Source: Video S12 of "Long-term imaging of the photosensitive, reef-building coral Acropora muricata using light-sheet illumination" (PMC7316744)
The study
The authors build a light-sheet microscope for small living coral colonies with many polyps, and compare it with conventional fluorescence microscopy. They follow polyp behaviour, tissue condition and fluorescence intensity under different amounts of blue excitation light.

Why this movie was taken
It is from the comparison with conventional widefield epifluorescence microscopy, here set up to keep light exposure low. An untransformed, unstained A. muricata polyp was excited at 470 ± 10 nm and 1.0 mW/cm2 through a 4x, NA 0.2 objective. Stacks of 11 to 13 planes, 50 µm apart, were taken every 5 min, with dark phases in between. Green is the coral tissue's own autofluorescence; magenta is chlorophyll autofluorescence of the symbiotic algae (zooxanthellae) in the tissue. Single merged panel; the printed clock runs from 0.0 to 6.0 h over 72 frames. Each frame is probably a maximum intensity projection, but this is not stated for this movie. No scale is given.

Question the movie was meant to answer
How do the polyp, the surrounding tissue and the two fluorescence signals behave, if they change at all, during six hours of intermittent widefield imaging?

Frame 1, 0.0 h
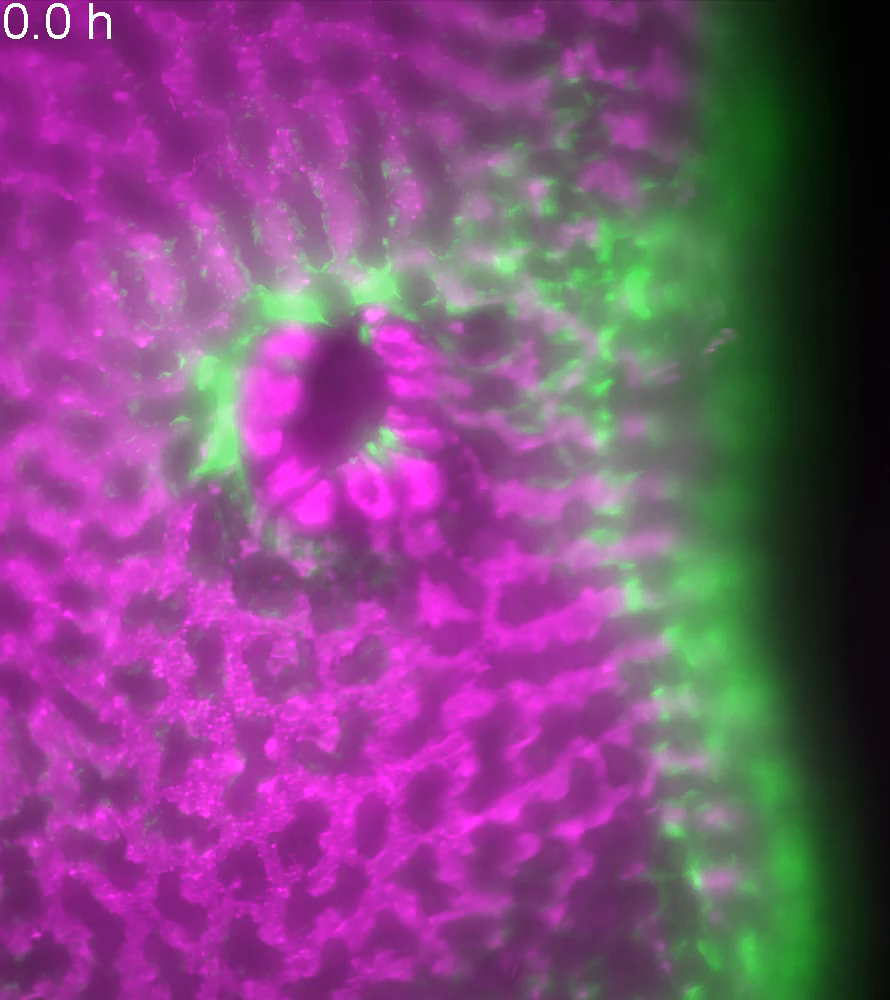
This is a single polyp of *A. muricata* and the thin coenosarc that joins it to its neighbours over the skeleton. Symbiotic dinoflagellates, housed in the host's gastrodermal cells, pass photosynthate to the coral and are reported here by their chlorophyll. The host signal comes from the coral's own pigments, probably GFP-like proteins. A polyp normally extends its tentacles by filling its gut cavity with seawater and retracts them with muscle. Strong blue light can trigger retraction, and in excess can damage algal photosynthesis and cause bleaching, so the experiment asks whether a low, intermittent dose leaves behaviour, tissue and both signals undisturbed.

At the start the polyp appears contracted or only partly open: roughly a dozen short, chlorophyll-rich lobes, probably tentacles, ring a dark central opening and none reaches outward as a long tentacle. Host fluorescence is strongest in patches on the corallite rim and along the colony edge, where chlorophyll is weak, suggesting fewer algae there, although widefield blur exaggerates the edge glow. The coenosarc carries algae in a continuous meshwork, its dim gaps probably marking skeletal projections under thin tissue, and in ridges radiating from the rim. The tissue looks intact, with no obvious bleached or torn areas.

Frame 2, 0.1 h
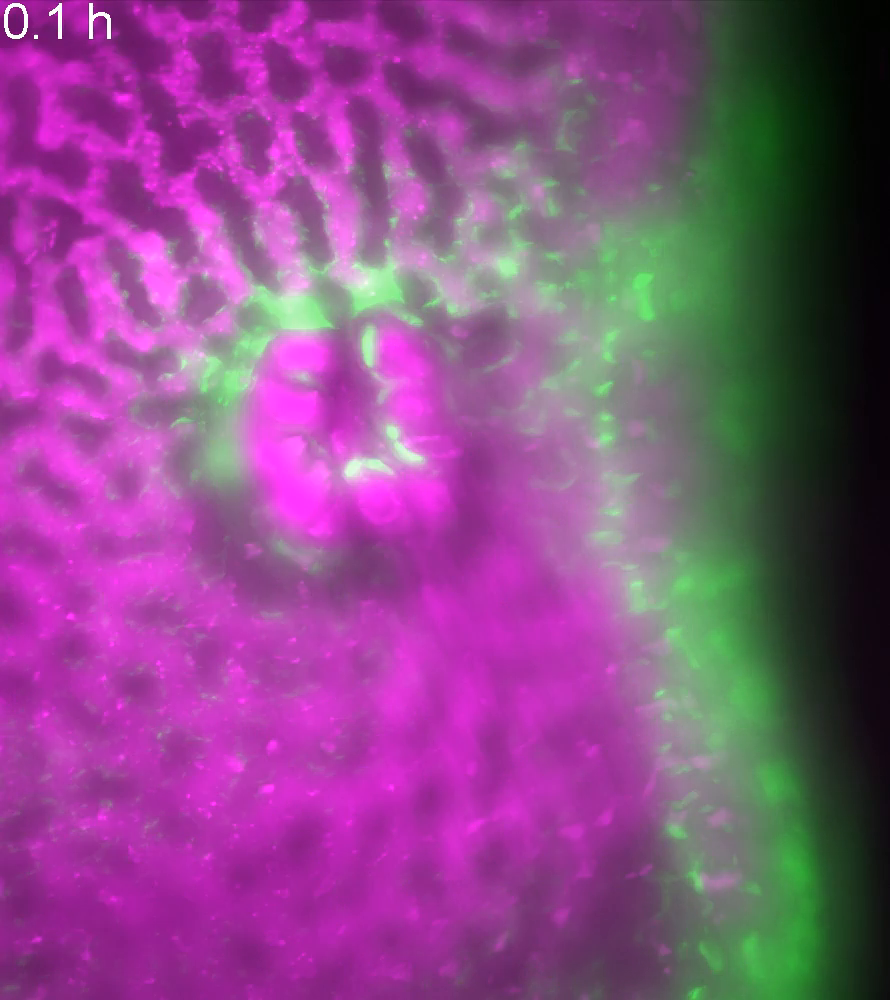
Within about five minutes the polyp has changed posture: its chlorophyll-rich lobes have swollen and merged into a thicker ring, closing most of the dark central space while the ring's outer boundary grows only slightly. Seawater entering the gut cavity and filling the tentacles would explain this, so the polyp is probably beginning to expand, though contraction bunching the lobes together could look similar. Sharp, host-fluorescent bars now line the inner edges of several lobes, probably pigmented tentacle or oral tissue brought into view rather than newly made pigment.

The coenosarc changes too, and unevenly. Above the polyp its algal meshwork is crisper, while below it the mesh has blurred around scattered sharp specks. Local inflation and deflation of the tissue's fluid-filled canals could do this, but a shift in focus or tilt cannot be excluded. Because the rim patches above the polyp stay in place, the skeleton has probably not moved much. Five minutes is too short for algal growth, so the local brightening probably reflects tissue geometry and focus.

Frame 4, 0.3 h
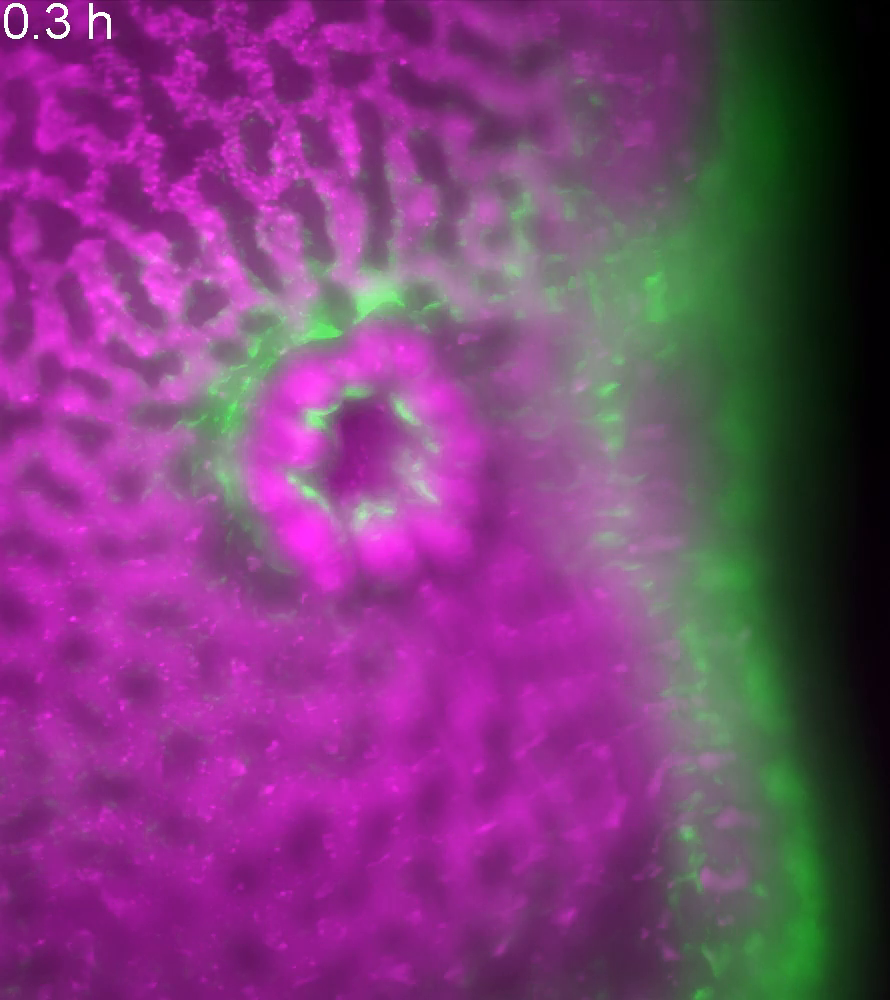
The polyp is opening further, most likely by filling its gut cavity with seawater. Its tentacle lobes have spread from a narrow, lopsided slit into a nearly round crown, extending furthest away from the brightly pigmented rim, where separate, finger-like lobes pushed outward first. The centre has reopened as a broad, chlorophyll-poor space, probably the oral disc or the entrance to the mouth. This wider crown favours inflation over the contraction considered earlier, though the tentacles are still short.

Host-fluorescent bars now line most of the inner margin. They have moved with the lobes, so existing pigmented tissue is probably being turned into view. One host-fluorescent rim patch has narrowed beside the spreading crown, partly because the crown covers or reshapes it.

The pigment is also fading. Since 0.1 h host fluorescence has dropped by about a fifth across the colony, including coenosarc that has not moved, so posture cannot account for it; photobleaching or photoswitching of the host pigment under blue light is likely. Chlorophyll is about a tenth below its 0.1 h peak, only slightly under its starting level, and the algal mesh is intact. The polyp expands regardless of this dimming.

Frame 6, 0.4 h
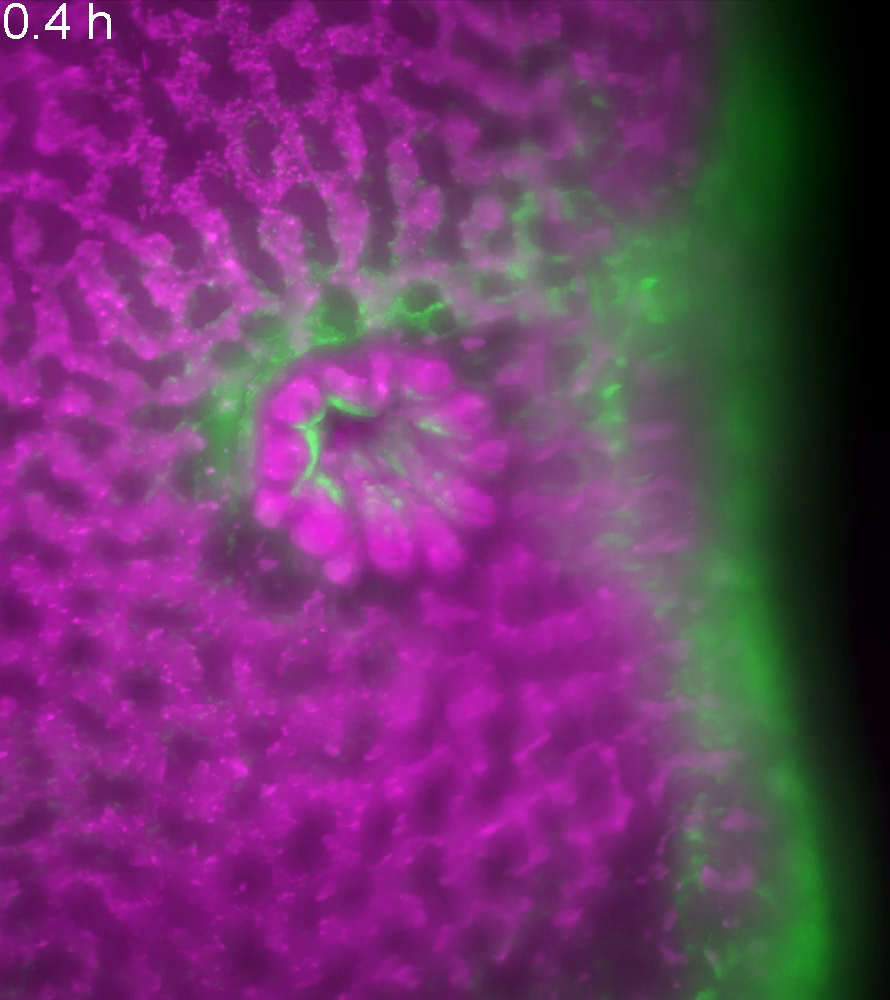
The polyp is still expanding, and its crown is separating into individual tentacles, probably as seawater stiffens each hollow tentacle and pushes out its tip. About a dozen chlorophyll-rich, round-tipped lobes now stand apart. Those facing away from the pigmented rim have lengthened most and splay outward, while those beside the rim stay short or are seen end-on. The crown has also shifted slightly away from that rim, so the polyp is probably leaning as it rises, with unequal tension in the body-wall muscles one possible cause.

The dark centre has shrunk to a recess near the rim-side tentacles, and pale host-fluorescent streaks run from it along the opposite tentacles. These are probably their oral faces and the oral disc coming up into view, so much of the earlier dark space was probably a hollow rather than the disc itself.

The bright rim patch has thinned into fine outlines around the gaps, through stretching or refocusing combined with real dimming: host fluorescence keeps falling throughout the colony and is now about a third below its start. Chlorophyll has dropped by about a tenth in this step, evenly across still tissue. The lower coenosarc mesh is clearer, so the algae are still in place and simply emit less or are imaged less brightly.

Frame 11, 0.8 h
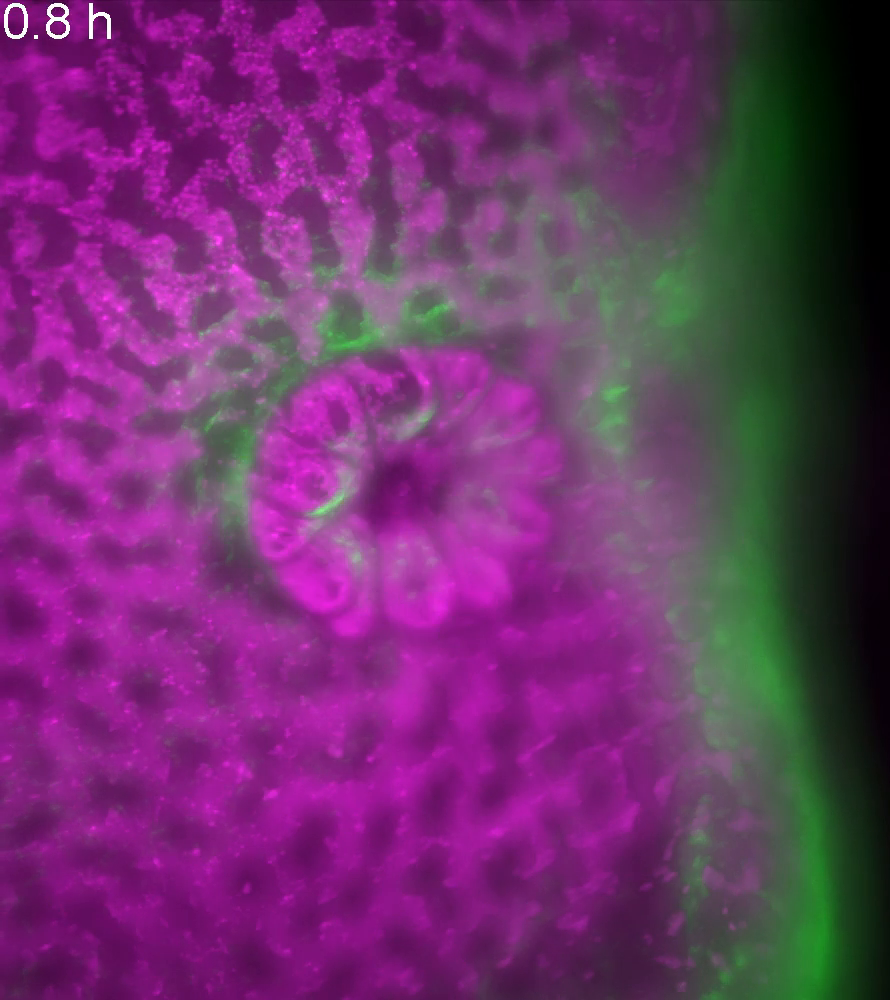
The polyp keeps inflating, now mostly by swelling its tentacles rather than lengthening them. The crown is roughly a fifth to a quarter wider, and the separate fingers on its free side have become plump lobes packed side by side. The crown's edge barely moves along the pigmented rim, so it spreads mainly away from it, probably because the corallite wall confines that side.

Widening was gradual at first. Near 0.7–0.8 h the tentacles beside the rim changed more abruptly, with chlorophyll-rich borders now surrounding dim centres. This fits hollow, water-filled tentacles whose gastrodermis carries the algae, although a tilt that brings tentacles end-on or into focus could also expose this structure.

The dark recess is now round and nearly central, probably the mouth region, as the oral disc levels out. The host-fluorescent bars have shortened and moved inward with the swelling lobes, mainly by reorientation. Host fluorescence as a whole is still dimming, by a further tenth or so, which fits continued bleaching of the pigment. Chlorophyll has stopped falling and the coenosarc's algal mesh is essentially unchanged, so the exposure has not visibly triggered retraction or loss of algae.

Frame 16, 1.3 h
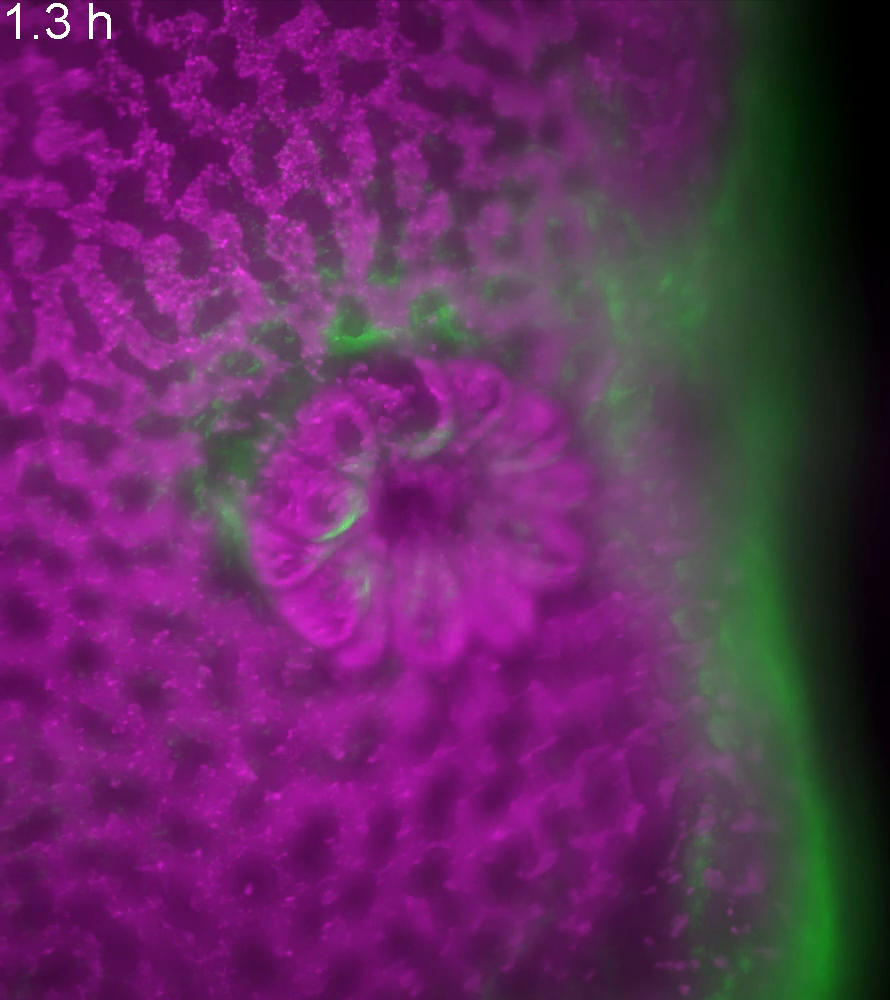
The polyp keeps expanding, and its tentacles are now lengthening as well as swelling. The crown is about a tenth wider, and its free-side tentacles have become longer, narrower petals, as expected if seawater pressure is extending hollow tentacles while their muscles relax. Growth was gradual until about 1.2 h. In the last step the crown moved off the pigmented rim and opened a dark gap there, so the wall does not simply hold that side in place as I suggested; the whole polyp is probably leaning or rising.

The tentacle nearest the rim has a wider dim lumen, with chlorophyll in clumps along one side, probably clustered algae in a stretched gastrodermis. The tentacles look less bright overall, and thinning is not the whole reason, because chlorophyll also falls by about a tenth across the unmoving coenosarc. Quenching or slight bleaching of chlorophyll, or a focus change, could explain that.

Host-fluorescent tissue is uncovered again beside the crown from about 1.0 h. Elsewhere the host signal has sunk to about half its starting level, in patches toward the colony edge and in plain coenosarc alike, so pigment bleaching is a better explanation than tissue shifting alone. The algal mesh is largely unchanged, with no sign of retraction or widespread algal loss.

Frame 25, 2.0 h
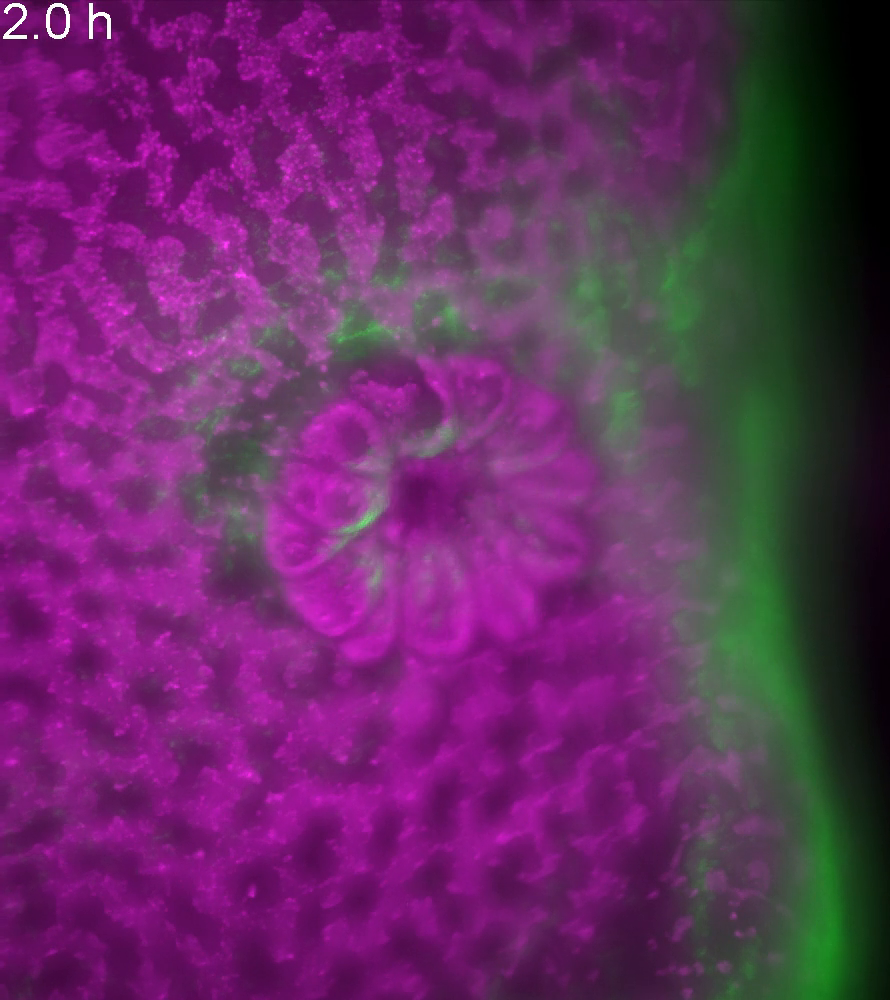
The polyp has largely stopped expanding and is holding its partly extended posture. The crown's width is almost the same as at 1.3 h, and the tentacles remain plump petals around the mouth region. Probably the water pressure in the gut cavity is now roughly balanced by tension in the body-wall and tentacle muscles.

The polyp still makes small movements. Near 1.7 h the central recess and the host-fluorescent bars beside it briefly shifted, then largely returned by 1.8 h, which suggests a slight tilt or squeeze by the muscles rather than the start of a retraction. By 2.0 h several tentacles show clearer chlorophyll-rich borders around paler interiors, supporting the hollow-tentacle reading, though a small change in focus could add to this.

The fading of the host pigment has also levelled off. Its signal holds at about half the starting value, perhaps because the most bleachable pigment is already spent, while brightness along the neighbouring rim varies between time points as the crown moves. Chlorophyll recovers by a few per cent, so its earlier drop was at least partly reversible. The coenosarc keeps its algal mesh, with no visible algal loss or tissue damage.

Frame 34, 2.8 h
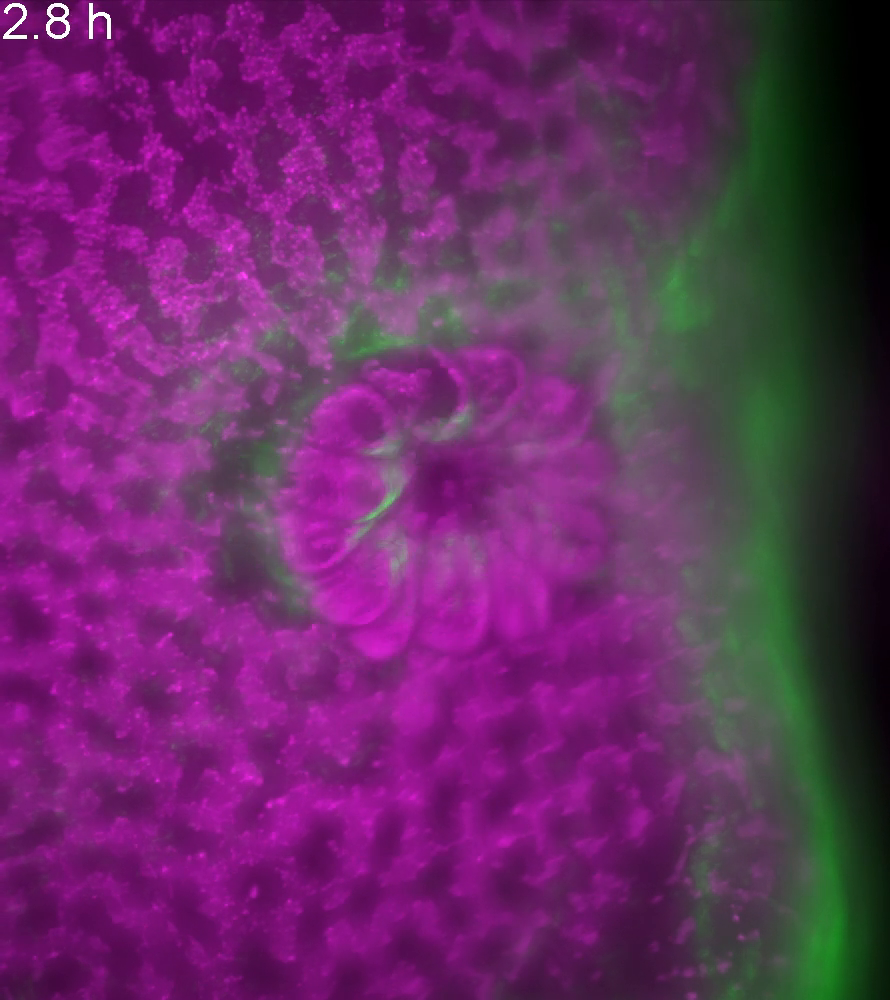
The polyp stays open, but it is actively adjusting its posture. By 2.2 h the crown had widened slightly toward the colony edge and against the pigmented rim, closing much of the dark gap there. At about 2.5 h the side facing away from the colony edge drew inward and its tentacles bunched, while the host-fluorescent bar beside the mouth region sharpened. By 2.7 h most of that width had returned, and by 2.8 h this side had drawn in a little again. The steady balance I proposed at 2.0 h is therefore better described as small, reversible muscle contractions against the water-filled gut, though their trigger is unknown.

The crown ends about as wide as before but displaced toward the colony edge. Coenosarc landmarks hold still, so the polyp itself is probably leaning. The neighbouring rim patch flattens when the crown presses close and regains its shape when it withdraws, supporting covering or deformation over pigment loss. The algal mesh shows no obvious loss.

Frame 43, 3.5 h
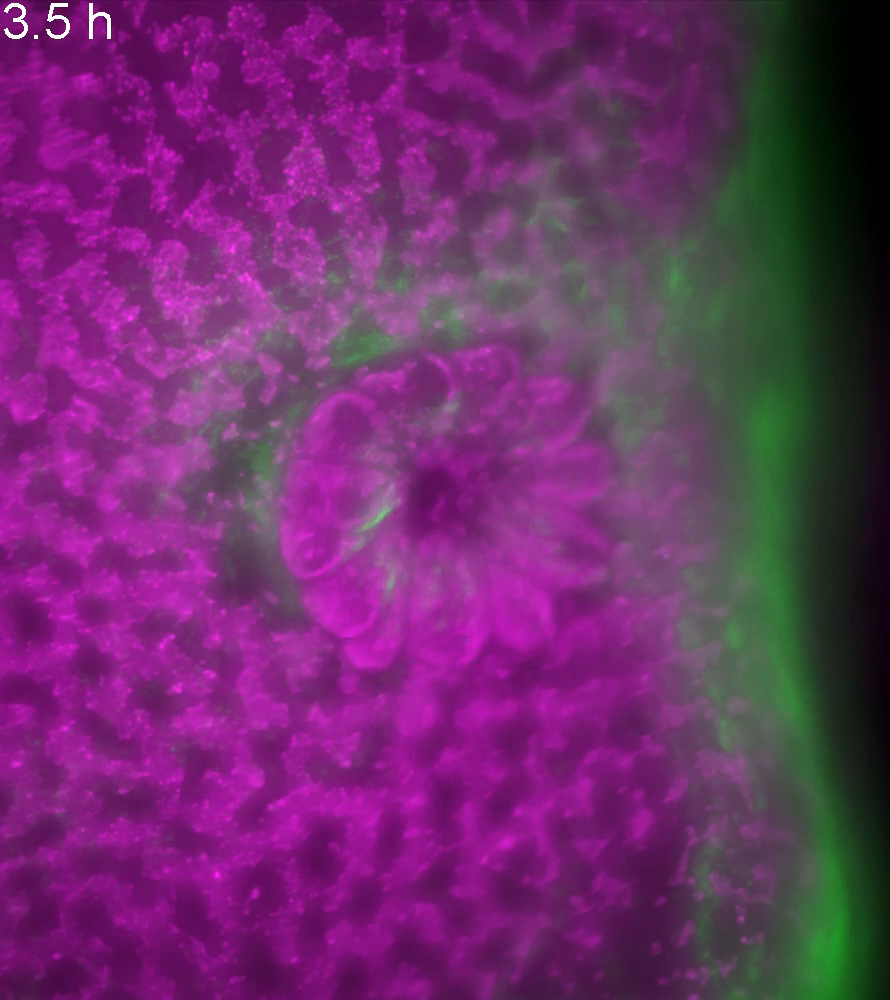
The polyp stays open and keeps making small, reversible posture changes, ending with slightly more distinct tentacles on its colony-edge side. The side away from that edge bulged outward by 2.9 h, was notched between tentacles at 3.0 h, drew in with crisp, bunched tentacles at 3.3 h and filled out again by 3.5 h. This repeats the earlier pattern of muscles briefly shortening against the water-filled gut and then relaxing, though the sampling is too sparse to call it a rhythm.

At 3.2 h the crown and much of the coenosarc became hazy while host-fluorescent mesh near the colony edge sharpened. Host and chlorophyll signals rose together by roughly a tenth everywhere at 3.2–3.3 h, then slid back by 3.5 h. A brief focus change probably explains so uniform a shift, although local tissue swelling could contribute; neither pigment could be replaced that fast in every tissue. Chlorophyll detail returned within minutes, so the haze was not algal loss.

In the upper colony-edge coenosarc a broad host-fluorescent patch narrowed to a streak at 3.3 h and kept that form to 3.5 h, probably through tissue reshaping or refocusing, while the algal strands there look somewhat clearer. Elsewhere the algal mesh persists without visible bleaching, and the polyp has not retracted.

